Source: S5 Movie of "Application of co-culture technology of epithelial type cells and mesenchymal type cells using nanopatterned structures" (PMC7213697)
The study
The authors grow epithelial-type and mesenchymal-type cells, alone or together, on ordinary flat culture dishes or on dishes patterned with nanopores, and compare growth, gene expression, secreted factors and metabolism.

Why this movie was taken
It is the flat-dish half of a flat versus nanopattern pair of co-culture movies. Human pluripotent stem cells (H9 embryonic stem cell line), which grow as colonies, are cultured with proliferative mouse fibroblasts (density 1 × 10^5, not treated with mitomycin-C) on a gelatin-coated flat dish. Live imaging on a Lumascope 720; single panel, greyscale transmitted-light view with no fluorescent marker described. The co-culture was observed for 3 days according to the text; the exact span of the movie, the frame interval and the scale are not given, and no clock or scale bar is visible in the frames supplied.

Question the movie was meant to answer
On a flat dish, how do the stem cells and the fibroblasts around them behave over time, in position, shape, movement and contact with each other?

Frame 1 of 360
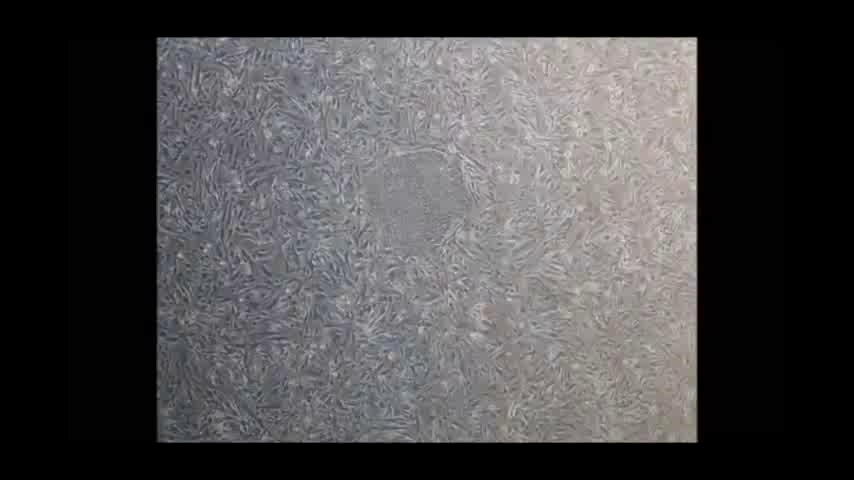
Two cell types with opposite social habits share this dish. H9 embryonic stem cells are epithelial: in such cells E-cadherin junctions typically bind neighbours into a tight, flat sheet, and the colony grows mainly by division within it. The mouse fibroblasts are mesenchymal: they crawl individually, align with one another and deposit matrix. Fibroblast feeders usually support stem cells with secreted factors and matrix, and are normally growth-arrested with mitomycin-C. These were not, so they can divide and compete for space, and the movie asks whether the colony holds its ground, spreads, or is compressed or overrun on flat gelatin.

At the start the fibroblasts already form a near-continuous layer, their spindle-shaped bodies packed into locally aligned patches that change direction across the dish. Scattered bright, rounded cells among them could be dividing, loosely attached or dying; one frame cannot separate these. A single stem cell colony sits in this layer as a smooth, finely grained island, its cells too small and tightly packed to resolve here. Along its upper edge and one flank, fibroblasts lie parallel to the border, so the two populations meet but remain segregated. That alignment probably reflects contact guidance or crowding against a cohesive edge; whether the fibroblasts are pressing on the colony needs later frames.

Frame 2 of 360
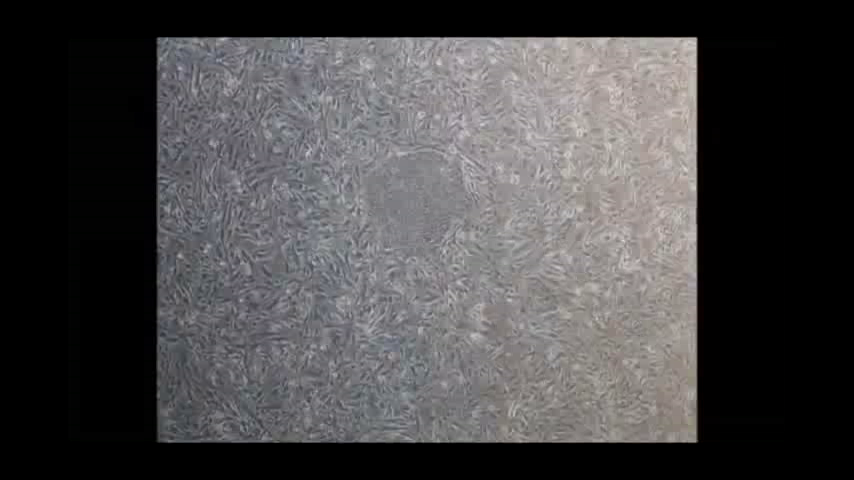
The co-culture does not visibly change over this single frame step. The stem cell colony keeps the same outline and smooth texture, and the fibroblasts arched along its upper edge and fanned along its flank hold the same positions and orientations. The bright, rounded cells nearby also stay where they were, so none can yet be called dividing, detached or dying.

This stillness says only that the interval is short compared with the time these cells need to move or divide. Fibroblasts usually crawl at tens of micrometres per hour or less, more slowly when crowded, and a cohesive colony's edge generally shifts over hours. The segregated border therefore persists from one frame to the next, but whether it is a stable boundary or one where fibroblasts are slowly pressing inward remains open.

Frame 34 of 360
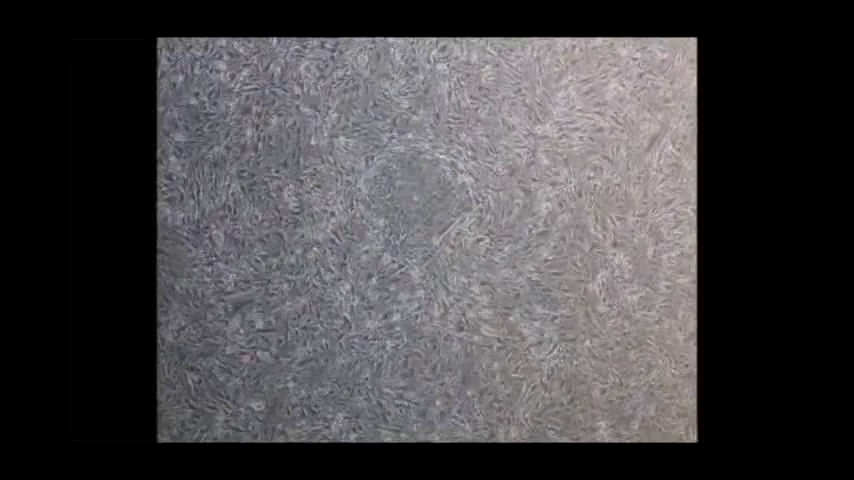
The fibroblasts are moving vigorously, while the stem cell colony stays in place as an island they go around. Across the dish the spindles slide and turn so much that their arrangement is replaced within about a dozen frames, yet the layer stays continuous. At the colony their movement takes on order: the single arc over the top becomes a broader band of curved, parallel cells, and others line up into a straight oblique file along the lower flank. Contact guidance along a cohesive edge probably explains this, because fibroblasts farther out show no such lasting order.

The colony changes from round to tapered, with straighter lower sides. Its traced area falls by roughly a tenth, which is close to the uncertainty of tracing so soft a border, so it is not clearly being overrun. The lower margin is the hardest part to follow, because stem cells there look as coarse as the fibroblasts beside them. Pressure from crowding fibroblasts or tension within the colony could both draw the sides straight. The interior also becomes less even, with a few bright specks that could be rounded stem cells, debris or fibroblasts on top. Division probably adds to the crowding, although I cannot follow a single division here.

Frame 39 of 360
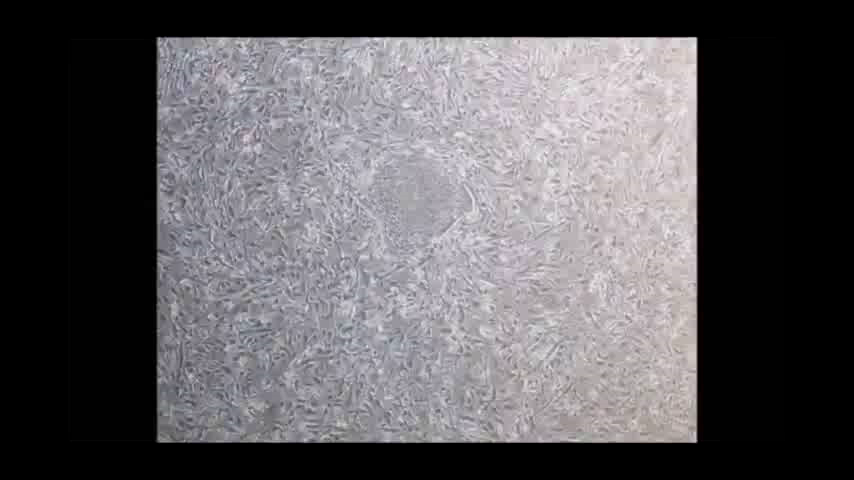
The stem cell colony is holding together as a cohesive island, and the fibroblasts wrap around it rather than replace it. It ends this interval about as large as it began, finely granular, with a distinct border that narrows toward its lower end. Fibroblasts line this border: a long, curved one hugs one flank, and others keep to the straight file along the lower flank. The boundary is therefore being maintained while the cells outside it keep moving.

The colony's straight, taut-looking edge probably reflects junctional cohesion and contractile tension within it, with fibroblasts guided along it, though their own contractility could also shape it. In human iPSC colonies grown against a barrier, active myosin and actin are concentrated at the edge, which retracts when cut (PMC10064534).

The fibroblast pattern seems to change in two abrupt steps, but the image detail refreshes at regular intervals and the exposure changes at both steps, including one brief bright frame at the end. Across these steps the pattern changes about as much as in other stretches of equal length, so I see no sudden migration and no clear gap in recording.

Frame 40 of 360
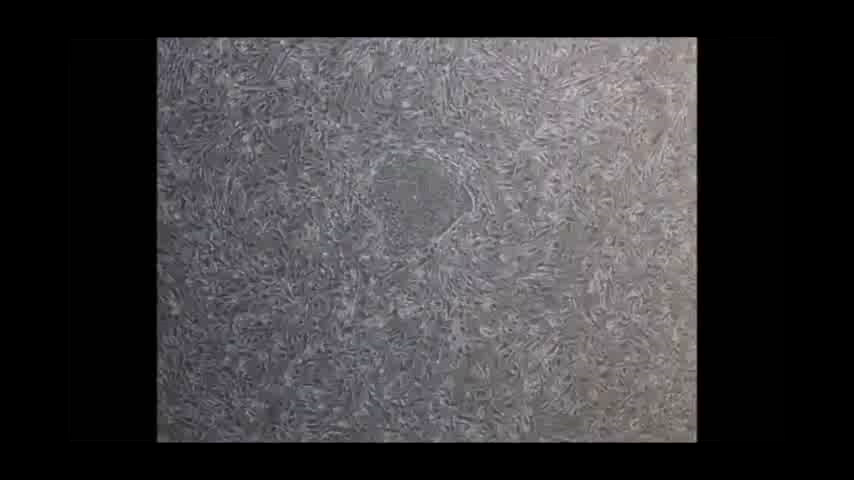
The stem cell colony keeps its ground, and the fibroblasts around it stay wrapped along its border. The granular island has about the same size and position, still narrowing at its lower end. The long curved fibroblast on its flank remains and runs on into the straight line of cells along the lower flank, with a full arc of parallel cells over the top. Most of this near-continuous rim was already there; it is easier to see now because the brief brightening has ended. It shows fibroblasts aligned on the colony's cohesive edge, not a sudden recruitment of new ones.

Farther out, many spindle-shaped cells no longer match their earlier pattern, while some aligned patches persist. A mismatch of this kind is expected, because these cells have been rearranging within a few frames throughout, and the change in image detail exaggerates it. What survives is the segregation itself: I see no clear fibroblast entry into the colony's interior and no clear outgrowth from it.

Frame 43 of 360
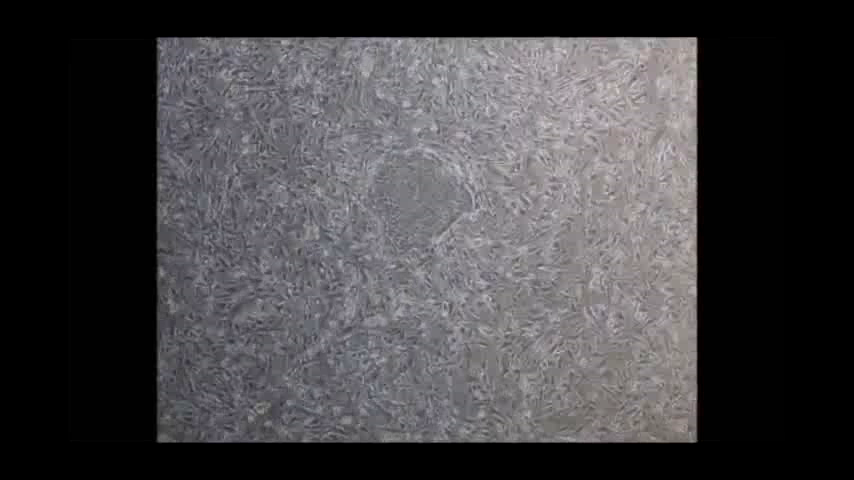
The stem cell colony keeps its position and still excludes the fibroblasts from its finely granular interior, and the rim of aligned fibroblasts around it persists. The cells curved over the top and around the adjoining side remain, and a straight file still lies along the lower flank. Only the far end of that file, beyond the colony, gives way to short, variously oriented spindles. Those outer fibroblasts may have turned or slid away, leaving alignment strongest where cells touch the cohesive edge, as contact guidance would predict.

The co-culture looks nearly still until the last step, when the fibroblast pattern shifts across the dish. The view brightens and its detail refreshes in that same step, so movement made over several frames probably appears at once, and no migration speed can be drawn from it. Individual fibroblasts outside the rim thus come and go, while the alignment at the border and the segregation of the two populations last.

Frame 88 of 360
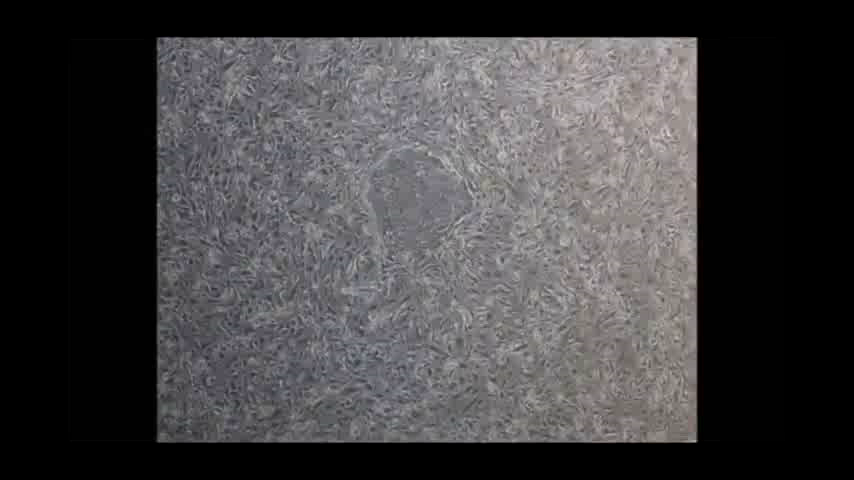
The stem cell colony still holds its ground, but its outline is becoming more angular as fibroblasts rearrange around it. The rounded upper shoulder gives way to straighter sides meeting at a corner on one flank, while the opposite flank, earlier a diffuse margin, gains a distinct border that continues as a thin strand past the colony's lower end. Its overall extent changes little, so there is no clear net growth or overrunning. Straight sides between corners suggest tension along the border, perhaps from contractile fibroblasts pulling or pressing against a cohesive sheet, though the colony's own cortical tension could do the same.

Along the lower flank, the straight line of fibroblasts loosens, reappears, then ends as several short, oblique cells, so individual fibroblasts there seem to turn over while the boundary persists. Below the colony, fibroblasts reorganise into small curved patches. Bright specks in the colony could be dying cells, debris or cells on top.

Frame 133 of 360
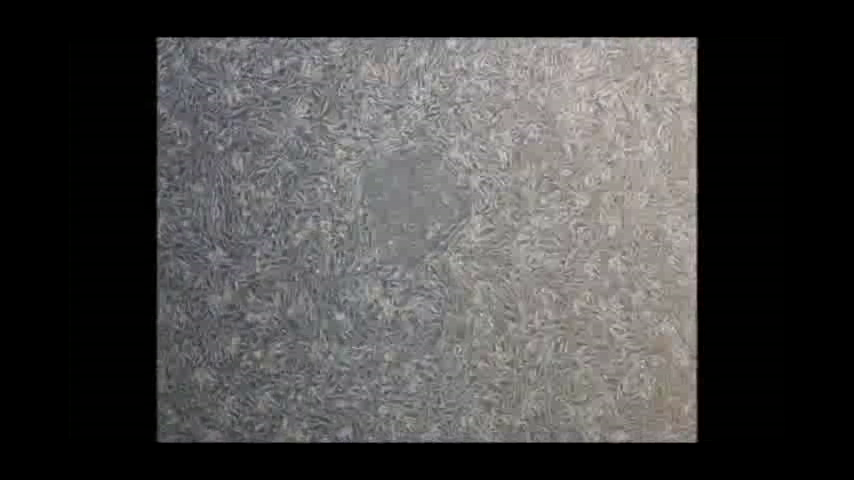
The stem cell colony is growing outward while its interior stays free of clear fibroblast entry. Its traced area rises by roughly a third from its smallest extent around the start of this interval. The expansion is gradual and occurs on several sides: the tapered lower end fills out into a broad, blunt one, the lower flank shifts outward, and the opposite flank recovers the ground it had lost and bulges a little. Stem cell division within a cohesive sheet would drive such growth, but spreading of the cells or fibroblasts yielding ground would look similar, and no divisions are resolved.

The angular outline I noted earlier was temporary: the colony rounds up, then regains a straight lower flank where fibroblasts again lie in parallel. That suggests the border is repeatedly remodelled, probably by shifting tension and contact guidance. The bright arc over the top fades, though weaker contrast may hide cells still there.

Farther out, fibroblasts keep reorienting into new local patches without opening the layer, so crowding has not yet stopped them. Their arrangement does begin to last somewhat longer from frame to frame, a first hint that they are slowing.

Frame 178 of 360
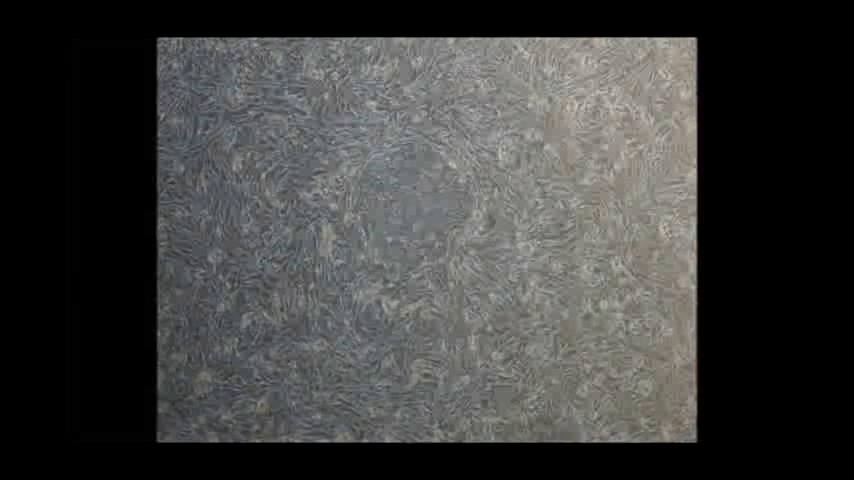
The fibroblasts are coming to rest. At the start of this interval their arrangement still turns over within about a dozen frames; by its end most spindles can be matched in place across the same span. As they slow they settle into longer, more coherent streams, and around the stem cell colony these bend into concentric bands over its top and down both flanks. Crowded, elongated cells commonly align this way, because neighbours block turning and steer one another along their long axes. Crowding by continued division probably causes the arrest, with contact inhibition and deposited matrix helping; spent medium could also contribute. The colony acts as an obstacle that the streams go around.

The colony keeps the ground it gained and expands slightly more before its border also becomes nearly stationary. Its lower flank can be followed throughout, although it grows harder to see when detail fades late. At the lower end the texture turns coarser, with short, bright cells near the margin. Stem cells there may be piling up or rounding, or fibroblasts may lie over or under that margin; transmitted light cannot distinguish these.

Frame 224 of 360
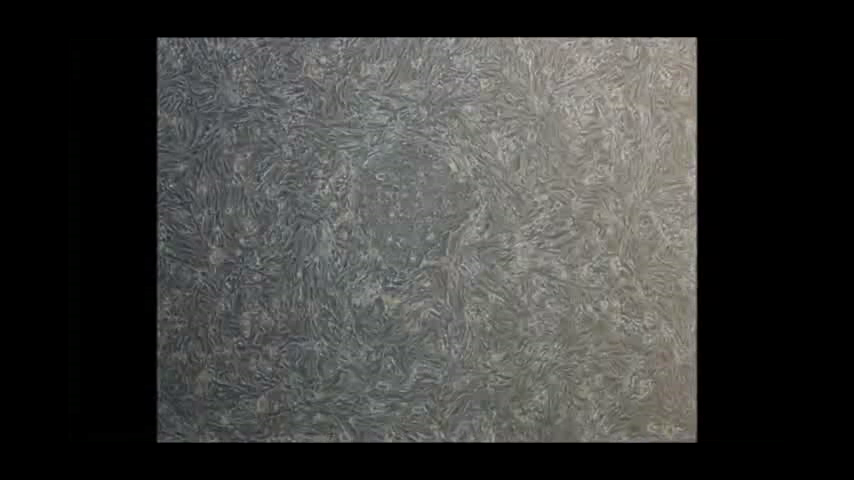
The fibroblasts have almost stopped, and the stem cell colony sits within them with a border that no longer moves. Far from the colony and beside it, the spindles keep their places and orientations through nearly the whole interval, with only slight lengthening and turning. The bands that curve over the colony's top also stay in place, even when detail fades. Such arrest of the entire layer fits crowding that leaves little room to slide.

The colony's lower border becomes clearer than before. About midway through the interval a straight oblique edge stands out along the lower flank and then persists, with fibroblasts packed beside it and fanning away from its corner. The coarser texture at the lower end was therefore not lasting fibroblast invasion. The colony tapers there and keeps the size it had grown to, so growth has stalled; confinement by the stationary fibroblasts or a slowing of the stem cells themselves could each explain that.

Inside, discrete bright specks become more noticeable, scattered rather than advancing from the edge. They are probably rounded stem cells, dividing or dying, or debris on the sheet, though clearer detail may exaggerate the increase.

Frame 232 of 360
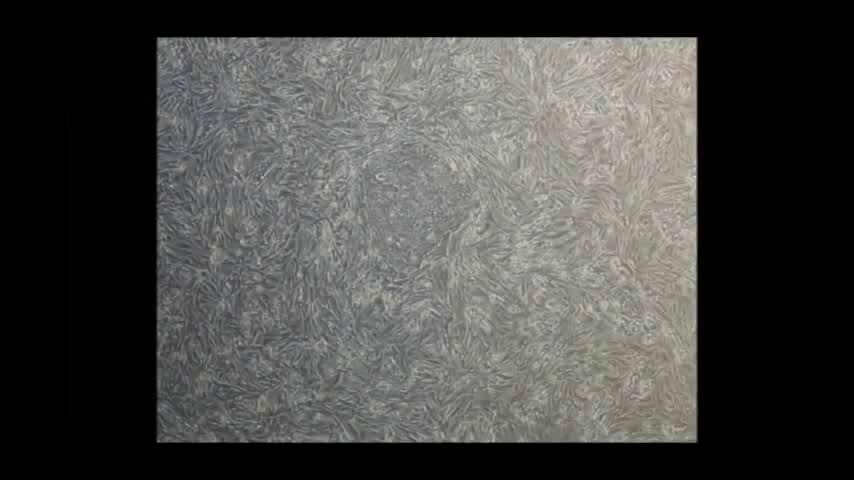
The co-culture is in a near-static stretch: the stem cell colony and the crowded fibroblasts keep their arrangement. The colony holds its rounded upper part, tapered lower end and straight oblique lower flank, with fibroblasts still fanning away from that edge. The border's persistence supports the view that it is a maintained boundary, probably combining cohesion within the colony with fibroblast alignment outside it. Away from the colony, curved and parallel fibroblast patches can be matched throughout, with only slight shifts at the last step, so crowded neighbours probably limit movement, although the interval may simply be short.

The bright specks inside the colony stay in place, then many lose distinctness late as its interior becomes more evenly granular. Because image detail changes across the whole dish at that moment, this does not show cells dividing, dying or detaching. The speck increase I noted earlier is therefore weak evidence of a change in the stem cells.

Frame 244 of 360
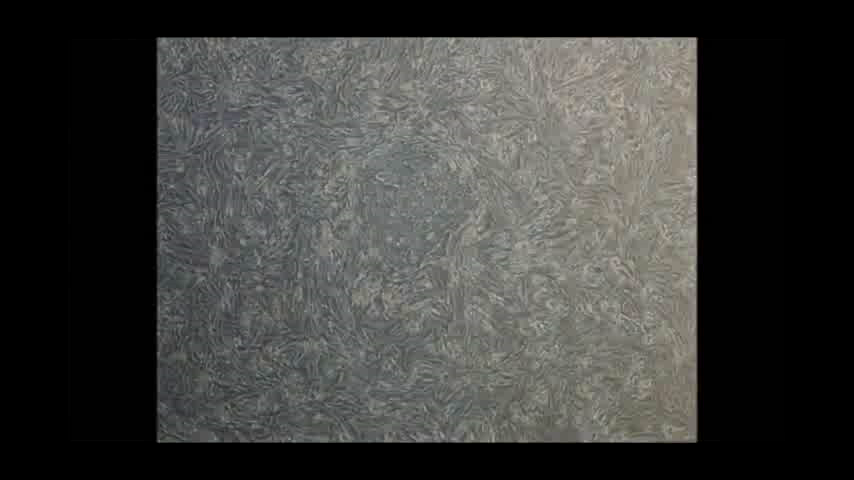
The stem cell colony and the fibroblasts stay in place, with only local adjustment where they meet. The colony keeps its rounded upper part and finely granular interior, and no fibroblasts clearly enter it. Along its lower flank the long, straight oblique edge becomes shorter and more broken about midway through the interval, while fibroblasts still fan from its upper corner. Fibroblasts there may have turned or slid along the margin, easing tension on it. The view also dims and loses fine detail, however, so part of that edge may only be harder to see.

Away from the colony, aligned fibroblast patches and a distinctive curled group of cells can be matched throughout, with slight shifts in orientation. The packed layer is therefore not flowing as a whole; crowding probably limits cells to small turns, although the interval may be short. The segregation of the two populations again outlasts the exact shape of their border.

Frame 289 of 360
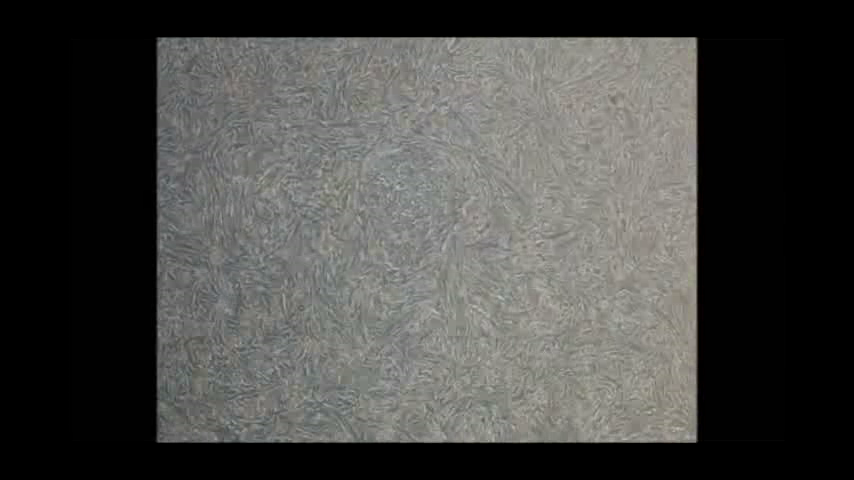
The stem cell colony is losing its even, finely granular sheet and, late in the interval, starts to draw itself inward. Bright specks gather in its upper part from about a third of the way through and persist through later brightness changes, so here I trust the texture change more than the earlier speck increase. By the last quarter, the specks and cells throughout the colony shift toward its centre, faster near the edge than in the middle, as in a sheet contracting as a whole. Its flank and upper border begin to move in as well. Actomyosin contraction across the connected sheet, or weakening of its attachment to gelatin, could start this; piling up, rounding or death of stem cells could explain the coarse texture.

The fibroblasts do not push it: they stay fixed right up to the colony while it moves. Those arched over the top and streaming down one flank keep their curved paths. At the lower end the oblique edge breaks into short spindle-like texture, so the border is hard to place there, but overrunning is not shown. Farther out a curled group loses its shape, while most neighbours can still be matched; softer contrast makes the layer look more finely streaked.

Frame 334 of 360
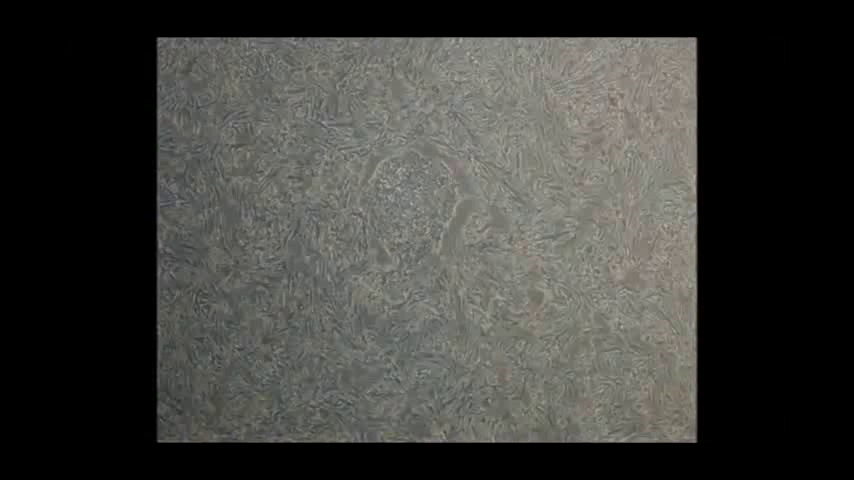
The stem cell colony contracts into a compact, sharply bounded island and pulls away from the fibroblasts around it. Its traced area falls by about 30 per cent from its largest extent. Cells inside it move toward its centre together, most strongly near the edge, while the fibroblasts just outside do not shift measurably. A bright rim first becomes distinct along one lower flank, then around the top and opposite side, and a smooth strip without resolvable spindles opens between this rim and the stationary fibroblasts. Because only the inner edge moves, the strip is ground the colony has left. It may be bare dish, matrix or very thin, flat cells; transmitted light cannot decide.

This resembles retraction of an adherent sheet when contractility and cell-cell adhesion outweigh attachment to the dish, as described for epithelial monolayers (PMC8478414). Loss of attachment or dying stem cells could have set it off. The colony probably thickens as it shrinks, which would explain the bright edge and the coarse, speckled interior.

The rim traces colony well toward its lower end, so it was not lost there. Most of the retreat happens in the first two thirds of the interval, and then it slows.

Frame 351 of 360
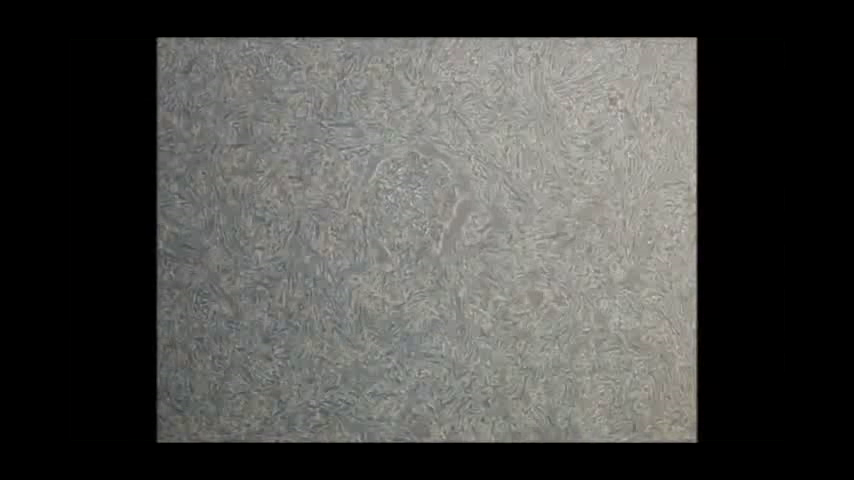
The stem cell colony keeps its compact, rimmed outline, and its retraction has come to an end. The bright edge still runs over the top and down the lower flank, and the smooth strip outside that flank lasts through the brightness changes at the same width. Neither the colony's edge nor the specks inside it now move measurably toward the centre. A balance between the colony's tension and its remaining attachment to the dish could hold it there, or the cells may no longer be contracting.

Inside, the coarse, bright texture is strongest in the colony's upper part, while the lower part grows duller and harder to tell from fibroblast texture. Stem cells may have drawn together into a thicker upper mound, leaving the lower part thinner, or fibroblasts may lie over or under it. Lower contrast contributes, and dying cells remain possible.

The fibroblasts farther out keep their aligned patches with only slight shifts, so the crowded layer remains static.

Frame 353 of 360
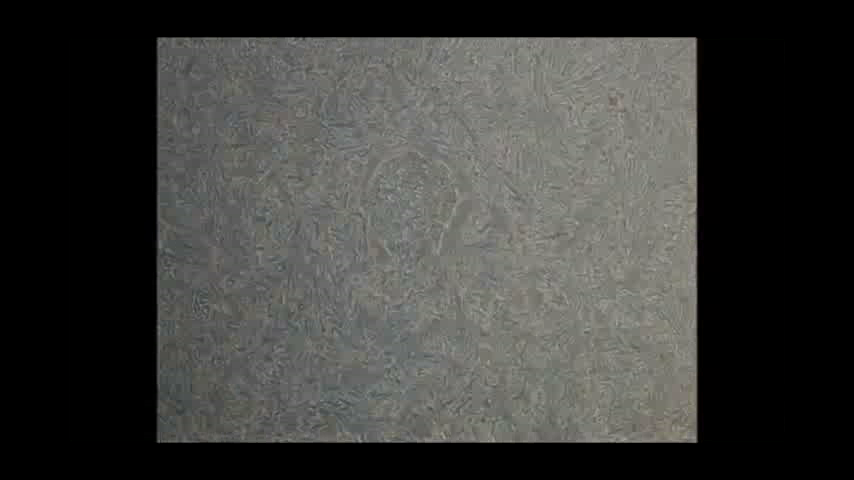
The co-culture does not visibly rearrange over these two frame steps. The stem cell colony keeps its compact outline, with the rim still running over the top and down both flanks to short oblique edges at the lower end. The smooth strip beside the lower flank also keeps its place and roughly its width, which fits the pause in separation I described last time: colony tension and the surrounding fibroblast layer may be near balance, though the interval is probably too short to test that.

The bright cells or debris in the colony's upper part become less conspicuous, but the whole dish dims and loses fine detail in the same steps, so this is not evidence that stem cells flattened, died or detached. The upper-to-lower contrast I read last time as possible thickening therefore depends partly on image quality. Fibroblast patches that remain resolvable, including the files fanning away from the colony, hold their orientation.

